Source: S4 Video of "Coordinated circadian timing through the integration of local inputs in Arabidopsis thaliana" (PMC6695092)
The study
The authors image circadian clock gene activity across whole living Arabidopsis thaliana seedlings, under several light conditions and genetic backgrounds, and compare it with mathematical models, to ask how clock timing in different parts of the plant is related.

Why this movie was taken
It shows a seedling that has never seen a light-dark cycle since germination. It was grown for 4 days in constant light and then imaged in constant red plus blue light at 22 °C (LL-to-LL). The wild-type (Col-0) plant carries GI::LUC: the promoter of the clock gene GIGANTEA drives luciferase, so luminescence reports promoter activity. One panel, one seedling, plate held vertically; the paper divides seedlings into cotyledons, hypocotyl, root and root tip. False colour from dark purple (low) to pale yellow (high), colour bar 400 to above 1000. One frame every 90 min (20 min exposure), from 120 to 240 h in constant light; no clock is printed. Scale bar (vertical line) 0.5 mm.

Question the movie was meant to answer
In a seedling never exposed to light-dark cycles, how does clock gene expression change over time in each part of the plant, and how does timing compare between positions?

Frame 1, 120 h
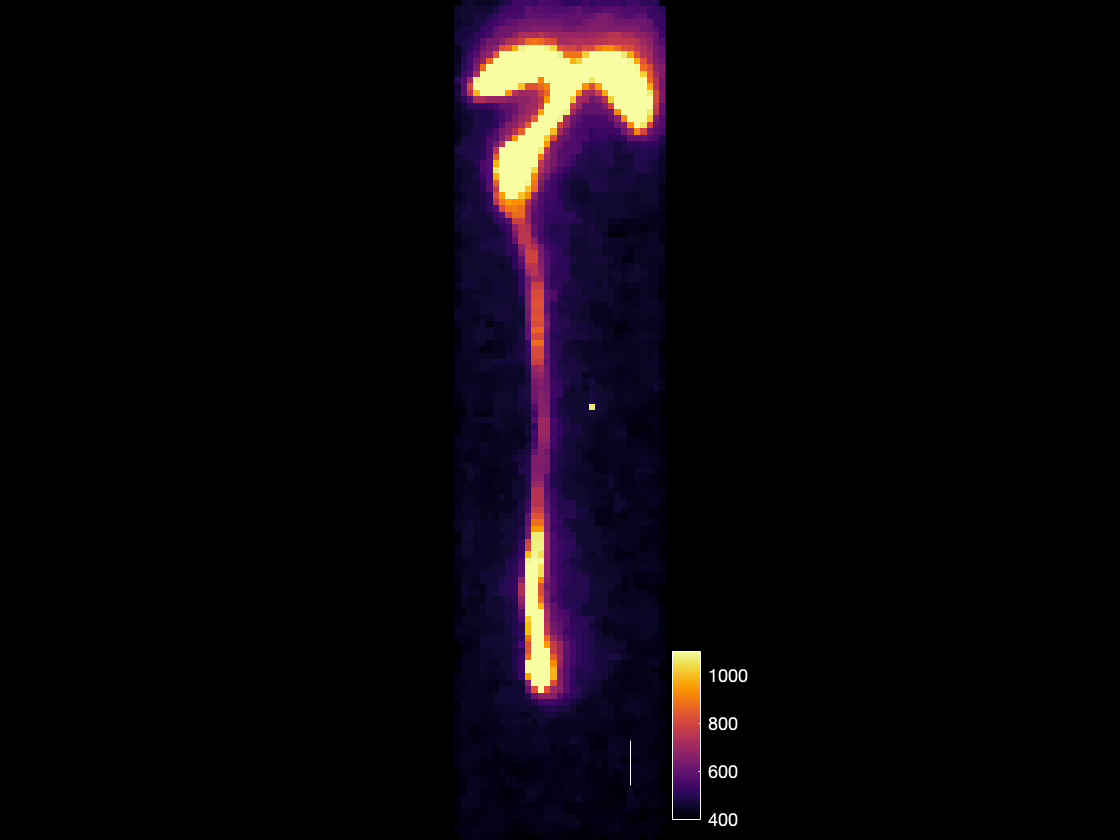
Nearly every plant cell carries its own circadian clock, a transcriptional feedback loop of roughly 24 h. In that loop GIGANTEA is an evening-phased gene: CCA1 and LHY repress it around subjective dawn, it rises as they decline, and later repressors, including the evening complex, bring it down again. GI::LUC reports this promoter rhythm as luminescence. Light-dark cycles normally help to align the cells' clocks. This seedling has had none since germination, so any order in timing between organs must come from elsewhere, such as a shared start at germination, intrinsic period differences between tissues, or signalling between neighbouring cells.

At 120 h, GI promoter output is already spatially uneven. The cotyledons and hypocotyl exceed the top of the scale, as do the root tip and about the last 2 mm of root behind it, while the upper and middle root sits lower, at roughly 600–800. The dim stretch may hold cells at an earlier or later clock phase than those at either end. It may also simply have fewer, larger, more vacuolated cells than the meristem, and so less luciferase per length. One frame cannot separate phase from expression level, and saturation hides differences within the shoot and tip. Only the coming rises and falls can show timing.

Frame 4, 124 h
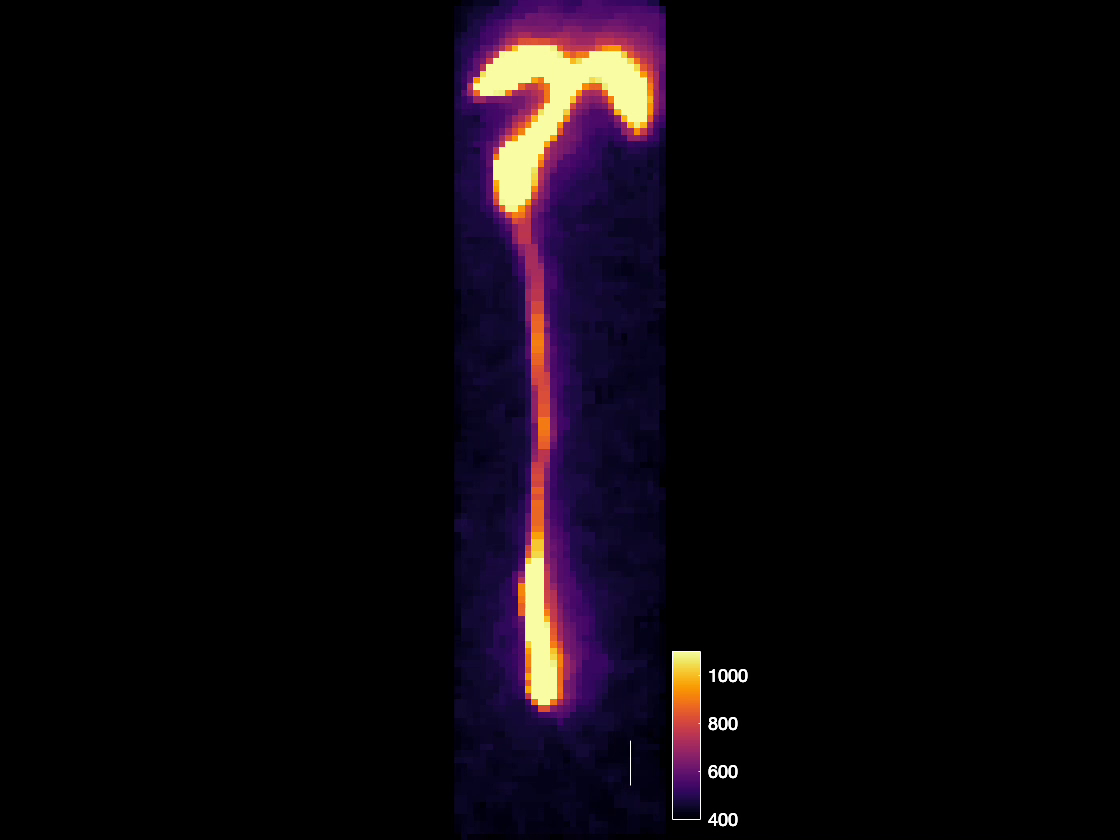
The clocks in the middle root are moving into their GI-rising phase, when CCA1/LHY repression is presumably lifting: promoter output there climbs from about 600–700 to 800–900 over these hours. Mature root cells do not change position, so this is a real change in expression over time, and it weakens the earlier idea that the dim stretch merely held less luciferase per length. The rise was not simultaneous: a band in the upper-middle root was already raised at 120 h, and the raised zone has since spread rootward, while the root just below the hypocotyl dimmed slightly. That fits a phase gradient, but cannot show whether cells signal to one another or just run with staggered phases.

The tip has grown about 0.2 mm. The strongly expressing zone behind it has drawn in at its shootward end by about 0.3 mm, so cells there are declining while the middle root rises. They may be past their peak, or losing expression as they mature. Shoot timing remains hidden by saturation.

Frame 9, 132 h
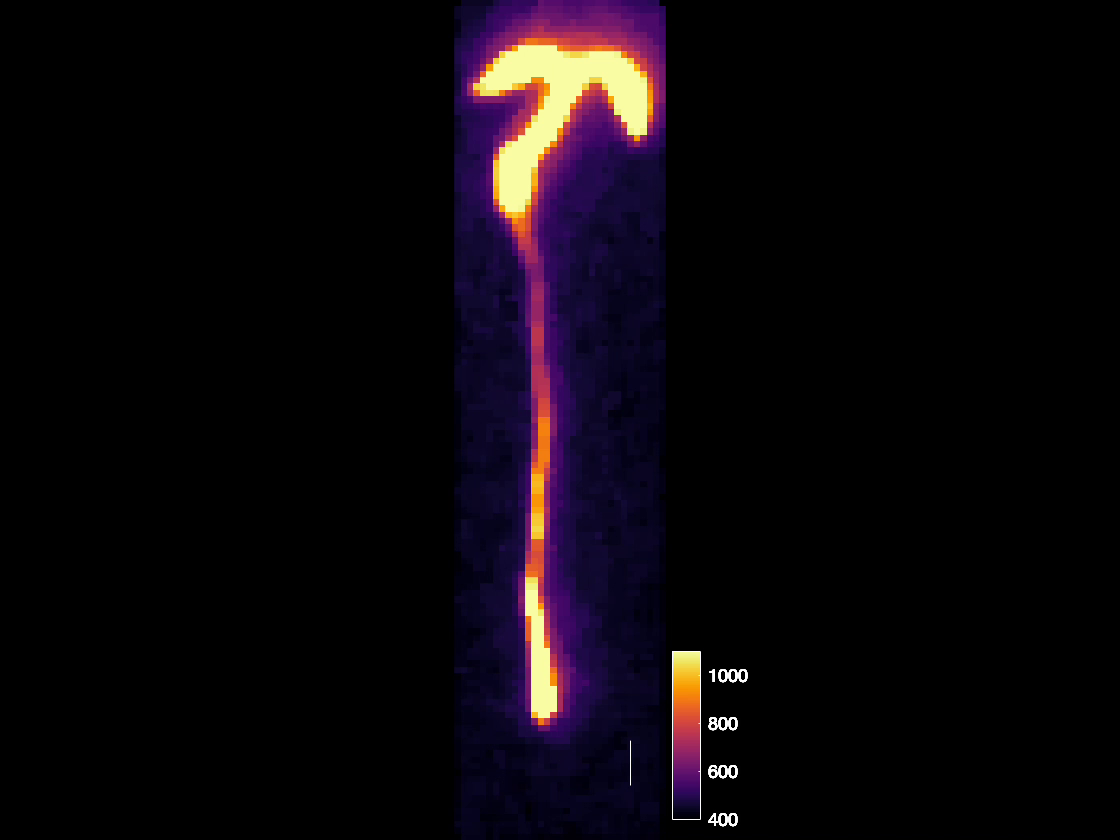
The middle root's clocks peak one after another: GI output crests first in the upper-middle root, then farther rootward. The upper-middle cells fall from roughly 850 to 700, the next stretch tops out near 126–129 h and eases, and cells above the tip zone climb from about 800 to 1000 by 129–132 h. The crest thus moves about 2 mm in 8 h, while the tip grows only about 0.15 mm, so phase is moving through mature cells that stay put. Later repressors presumably shut GI down behind the crest.

The zone behind the tip declines instead, narrowing along its length as its surrounding glow shrinks. Maturation at its shootward end alone would not explain this, so these cells are probably past their peak, ahead of the middle root.

Root cells beside the hypocotyl begin to rise, perhaps starting another cycle, though scattered light from the saturated shoot could contribute. Coupling and fixed phase offsets both remain possible.

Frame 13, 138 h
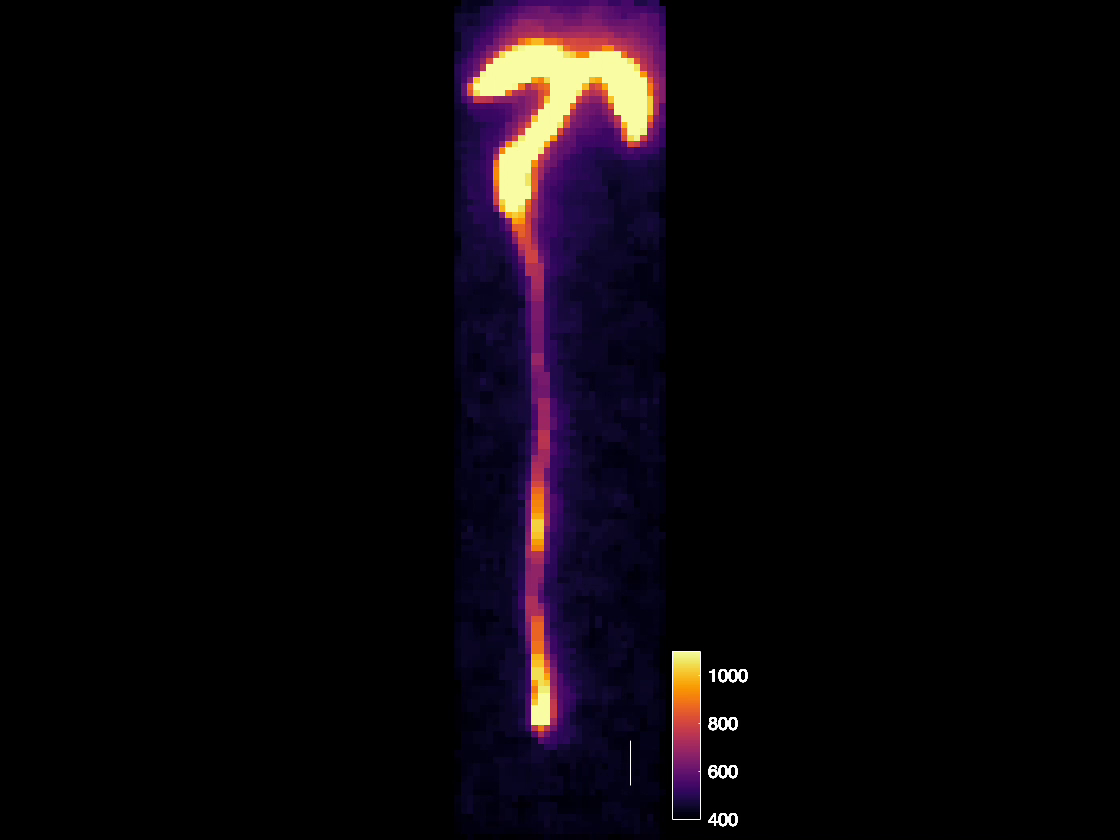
The middle root's clocks are now passing out of their GI peak from both directions, leaving one late-phased band about 2.2 mm behind the tip. That band stays near 900–1000, while cells on its shootward side fall from about 900 to 700 and cells on its tipward side drop from roughly 800 to 700. The travelling crest has therefore nearly stalled rather than running on to the tip, because the cells beyond it were already ahead in phase.

The tip zone declines strongly. Its saturated stretch shrinks from about 1.6 to 0.4 mm while the tip grows only about 0.1 mm, so GI is presumably being repressed in largely stationary cells. The tip stays brightest, but that may reflect higher expression in the meristem rather than a later peak.

Next to the hypocotyl, the rise strengthens and spreads rootward. The hypocotyl base is not visibly brightening, which makes scattered light less likely and a new cycle more likely.

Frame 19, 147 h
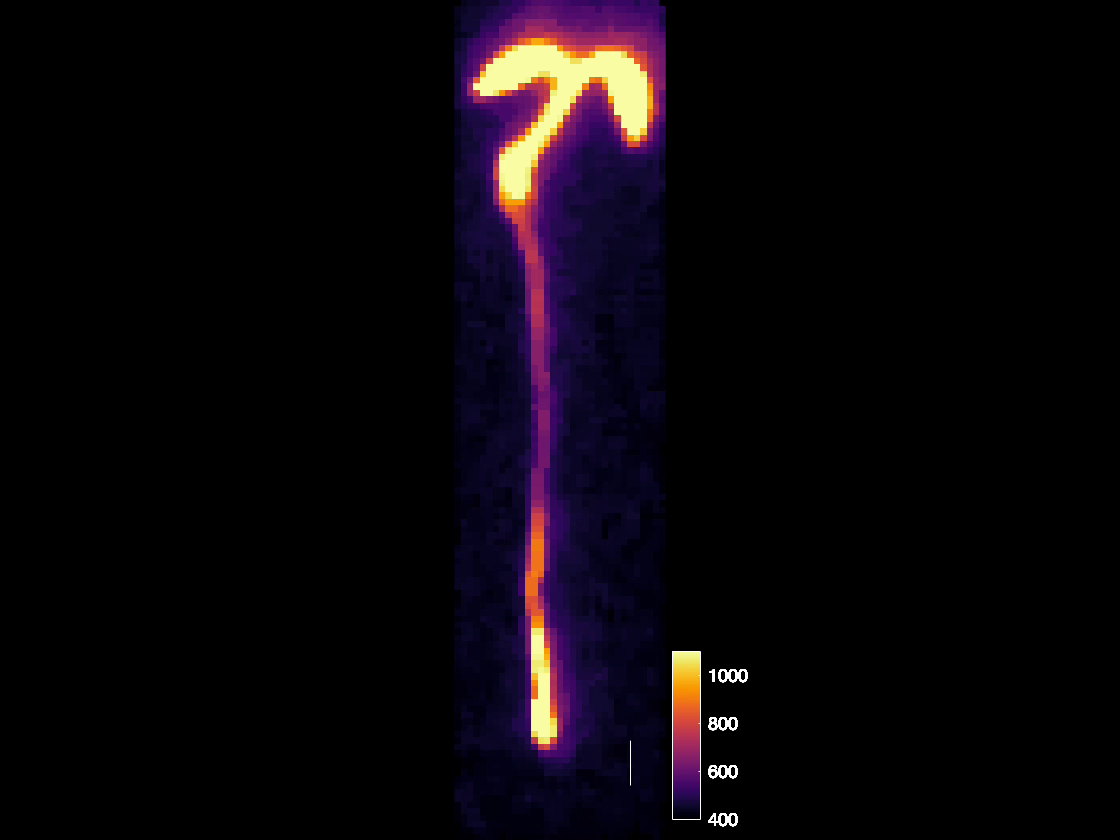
The clocks at the root tip have passed their GI trough and started a new rise, and this rise spreads shootward. The strong tip zone is at its smallest around 141–142 h. Cells just behind the tip then climb from about 780 to over 1000 by 147 h, followed by cells farther shootward, which reach about 850. The zone above 1000 lengthens by about 0.9 mm while the tip grows less than 0.2 mm, so mature cells must be switching the promoter back on, presumably as CCA1/LHY repression lifts.

The cotyledons, though saturated, cast a scattered glow that crests near 141–144 h and is now falling, so their GI output is probably past its peak as the tip rises. That also argues against a detector change.

The late-phased band narrows and fades from its shootward side. The tip's new rise now runs into its remnant, so early and late cells lie close together. Below the hypocotyl, the crest moves rootward and leaves dimming cells behind, while the lower hypocotyl itself declines slightly. Phase thus travels inward from both ends of the root. Cell coupling or different local periods could each produce this.

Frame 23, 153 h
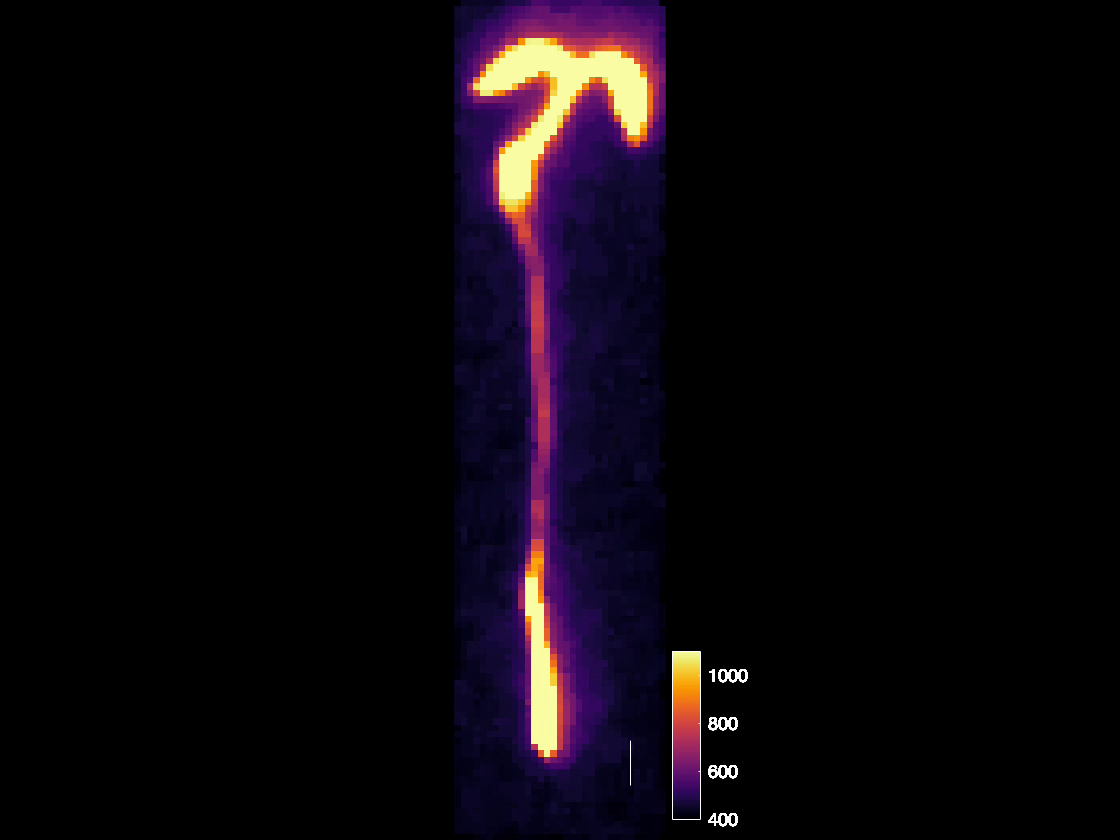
The root-tip clocks carry on into their GI-high phase, and the rise keeps spreading shootward through mature cells. The zone above 1000 lengthens from about 1.3 to 2.0 mm; the tip grows only about 0.15 mm, so most of the gain comes from the shootward edge advancing roughly 0.6 mm in 6 h. CCA1/LHY repression is presumably lifting later in cells farther from the tip. The old late-phased band now splits: its shootward cells fall from about 800 to 700, while its tipward cells climb from about 850 to over 1000. Neighbouring cells are thus moving in opposite directions through the cycle.

From the other end, the middle root rises from about 620 to 700–750, roughly a day after its earlier peak, which supports a circadian cycle. A dimmer stretch about 3 mm behind the tip still separates the two waves. Cells at the hypocotyl–root junction also brighten modestly, possibly a new rise there. Coupling and staggered periods remain unresolved.

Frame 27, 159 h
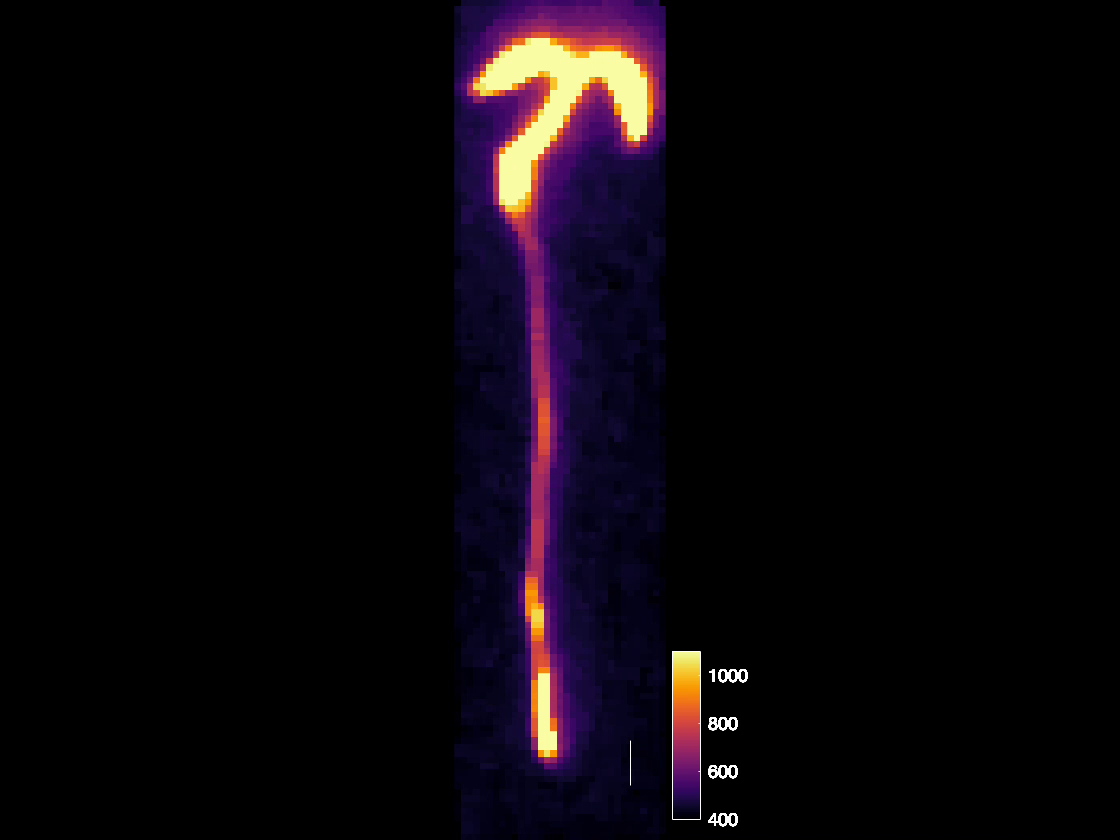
The root-tip clocks have passed their GI peak, and the promoter is shutting down again, presumably as evening-complex repression returns. The continuous 2.0 mm zone above 1000 first dips about 1.3 mm behind the tip at 156–157 h, then shrinks to about 0.9 mm by 159 h. The tip barely grows, so this is a change in expression, about a day after the previous decline.

Cells about 1.6 mm behind the tip hold near 1000 while their neighbours on both sides fall, so they are the last of the tip's own wave to shut down. Allowing for growth, they lie about 1 mm tipward of the 138 h late band, whose cells have already been through a trough since; this is therefore a different group of cells and not the same band displaced.

The middle root's crest moves rootward: upper-middle cells fall from about 750 to 650–700, while cells 3.8 mm behind the tip reach about 820 and the dim stretch beyond partly fills in. The hypocotyl base stays near or above 1000, holding the rise seen at 153 h, while the root just below it dims again. The base is probably in its own GI-high phase.

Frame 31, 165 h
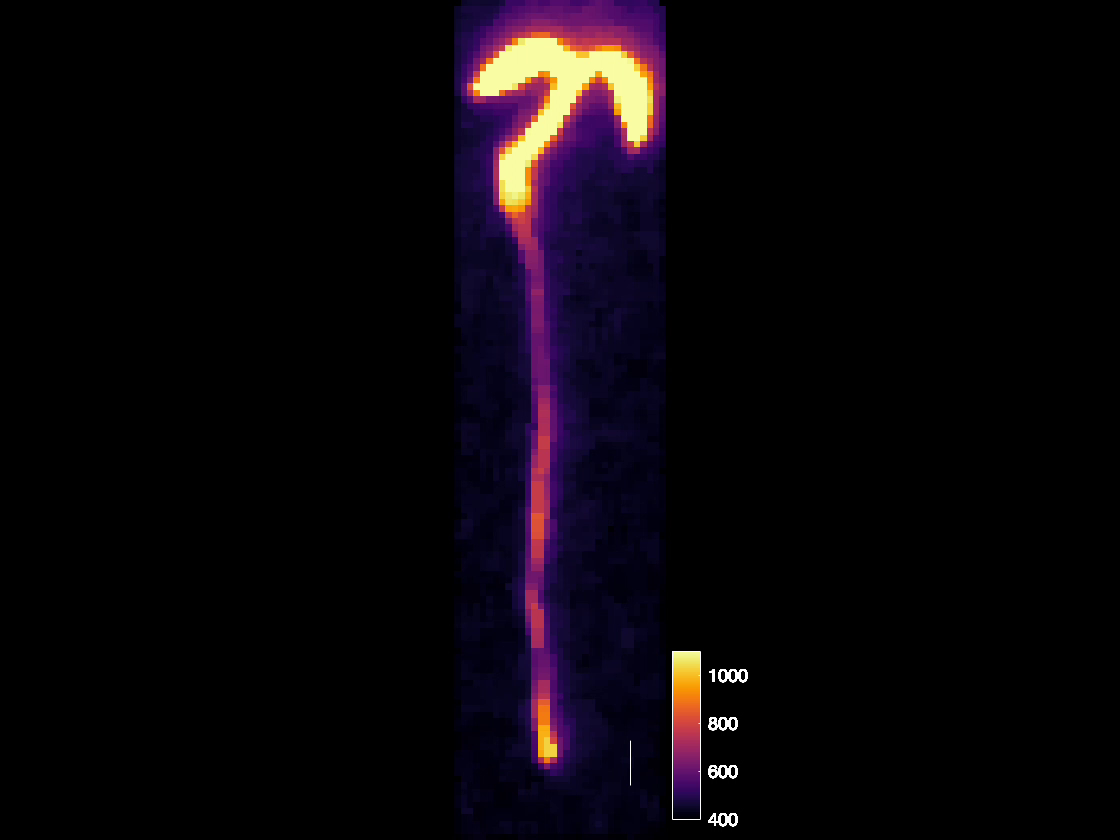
The root-tip clocks are moving into the GI-low phase, and shutdown sweeps tipward: the zone above 1000 retreats from its shootward end, from about 0.9 mm to a remnant of 0.15 mm at the tip, while the root grows less than 0.1 mm. Cells about 1.1 mm behind the tip are the dimmest, near 620 and still falling, so they have not yet reached their trough. The cells about 1.6 mm behind the tip now fall too, from 1000 to about 740, presumably as their repressors catch up.

The middle root's crest instead advances about 1.1 mm rootward, brightening the former dim stretch to about 820, while the upper-middle root falls to about 620. Cells that crest on its way, near 161 h, last crested near 130 h, about 30 h earlier, whereas the tip's shutdown has recurred after about 25 h. The two regions are thus running at different periods, as reported for single-cell CCA1 rhythms, which were fast in the root tip and slow in the upper root (PMC5988422). Coupling could still be acting on top of this. The hypocotyl base also drops below saturation at its rootward edge, so cells there are probably declining as well.

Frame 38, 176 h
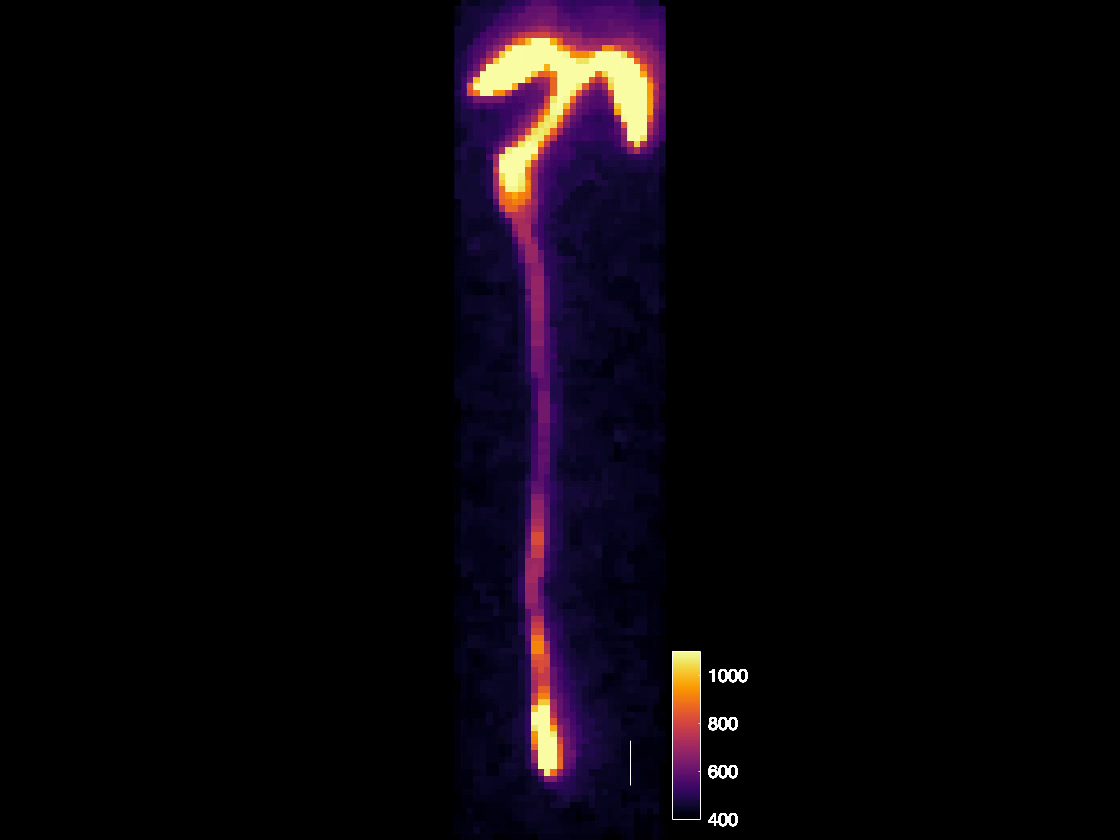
The root-tip clocks have passed their trough and are switching GI back on, with the rise spreading shootward. The tip is lowest at about 166–168 h, roughly 25 h after its previous trough. The zone above 1000 then lengthens to about 0.8 mm by 176 h while the root grows only about 0.15 mm, so most of the gain is promoter activation, presumably as CCA1/LHY repression lifts. Cells 1.0–1.5 mm behind the tip bottom out later, near 560–600 at 168–171 h, and then reach 800–840.

The middle root's crest nearly stalls about 2.6 mm behind the tip, narrowing as its shootward cells fall to about 600, and the tip's new rise now approaches it, repeating the meeting of waves seen at 147 h.

The shoot runs opposite to the tip. The glow scattered from the saturated cotyledons crested near 167 h, when the tip was lowest, and is now falling, and the upper hypocotyl drops just below saturation from about 173 h. The upper root rises weakly meanwhile, making scattered shoot light an unlikely cause. Tip and middle root keep different periods, but whether coupling also acts remains untested.

